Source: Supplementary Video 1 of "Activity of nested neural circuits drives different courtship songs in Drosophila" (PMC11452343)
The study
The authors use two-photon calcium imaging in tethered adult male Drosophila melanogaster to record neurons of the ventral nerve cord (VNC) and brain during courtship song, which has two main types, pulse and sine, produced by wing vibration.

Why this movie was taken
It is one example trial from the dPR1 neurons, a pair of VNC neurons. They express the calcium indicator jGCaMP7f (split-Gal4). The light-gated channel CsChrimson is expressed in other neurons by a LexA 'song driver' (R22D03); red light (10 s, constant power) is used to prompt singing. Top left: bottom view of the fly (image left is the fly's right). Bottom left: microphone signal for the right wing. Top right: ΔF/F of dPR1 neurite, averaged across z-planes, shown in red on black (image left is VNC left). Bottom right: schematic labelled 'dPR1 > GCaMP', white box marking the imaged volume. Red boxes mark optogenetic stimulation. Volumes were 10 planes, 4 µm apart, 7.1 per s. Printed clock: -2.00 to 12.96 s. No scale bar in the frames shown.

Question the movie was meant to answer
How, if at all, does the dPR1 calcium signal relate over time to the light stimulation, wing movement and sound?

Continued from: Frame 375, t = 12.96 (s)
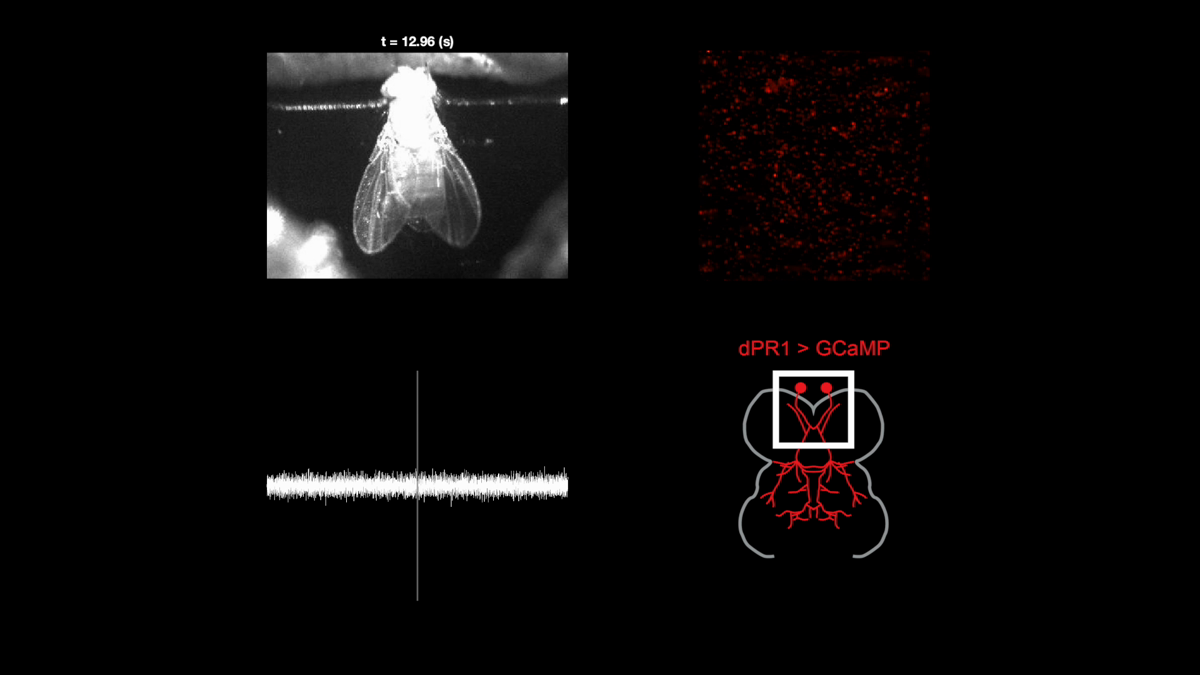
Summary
In the male's nerve cord, optogenetically excited song neurons engage wing motor circuits that alternate between pulse and sine, and dPR1 activity follows this alternation. At rest (-2.00 to about 0.1 s), dPR1 calcium was at baseline. Under light, its neurites lit up by 0.16 s, as the wings began to move, and the first pulses followed by about 0.21–0.26 s. Song then cycled under constant light. dPR1 calcium was high around pulse trains (4.04, 5.60, 9.04–9.12 s) and sagged in every sine bout, from the first short one (1.68 s) on. Peaks stayed similar, while troughs deepened as sine bouts lengthened (3.72, 5.92, 8.32–8.60 s), without reaching baseline. Calcium began recovering late in many sine bouts, up to about 0.1 s before the first visible pulses (3.80, 4.52, 5.36, 6.20, 8.72 s). Song ended about 0.15 s after the light. dPR1 rebounded briefly at 10.16–10.40 s as the wings folded, then its neurites faded, halving about every 0.45 s at first. By 12.96 s the network was near baseline and the wings were close to their original posture. Probably pulse-preferring excitation, inhibition during sine, or both gate dPR1.

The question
Partly answered. dPR1 calcium rises after light onset but does not simply follow the light: it falls and recovers repeatedly while stimulation is constant. Nor does it follow wing extension or sound amplitude. It dims during loud sine with the right wing extended (9.48 s; also 8.12 s) and stays bright during weak pulses (7.36–7.63 s). It relates best to song mode, being high around pulse (4.04 s) and lower in sine. The signal is too slow to resolve individual pulses. In the longest sine bouts it levelled off at a little under half its pulse level, then fell much faster once light and song had ended, so weak firing in sine is likely. Recoveries precede visible pulses by less than one imaging volume, so order is uncertain. This is one trial, and correlation cannot show that dPR1 drives pulse.

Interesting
1. dPR1 calcium turned upward before the first visible pulse at six of nine sine-to-pulse switches, and with it at the other three. Where wing retraction could be followed, it began at about the same time. A central switching command could recruit dPR1. Moderately sure of the pattern, unsure of the lead. Test with faster imaging or electrophysiology aligned to many switches, and by silencing dPR1.

2. dPR1 rebounded just after light and song ended, without recorded pulses. This could be release from sine-linked inhibition, in line with evidence for mutual inhibition and rebound between pulse and sine circuits (PMC10600009), or recruitment by a wing-folding command. Fairly sure it occurred here, unsure of the cause. Test by ending light during sine or pulse, recording both wings' sound, measuring dPR1 membrane potential and blocking its inhibitory inputs.

3. The left cell body was usually brighter and its calcium outlasted the neurites', while the right wing did most of the clear singing. This could reflect contralateral coupling, but unequal expression, depth or slow somatic clearance are equally plausible. Low confidence. Test by comparing left- and right-wing bouts across flies, using a calcium-insensitive reference label.

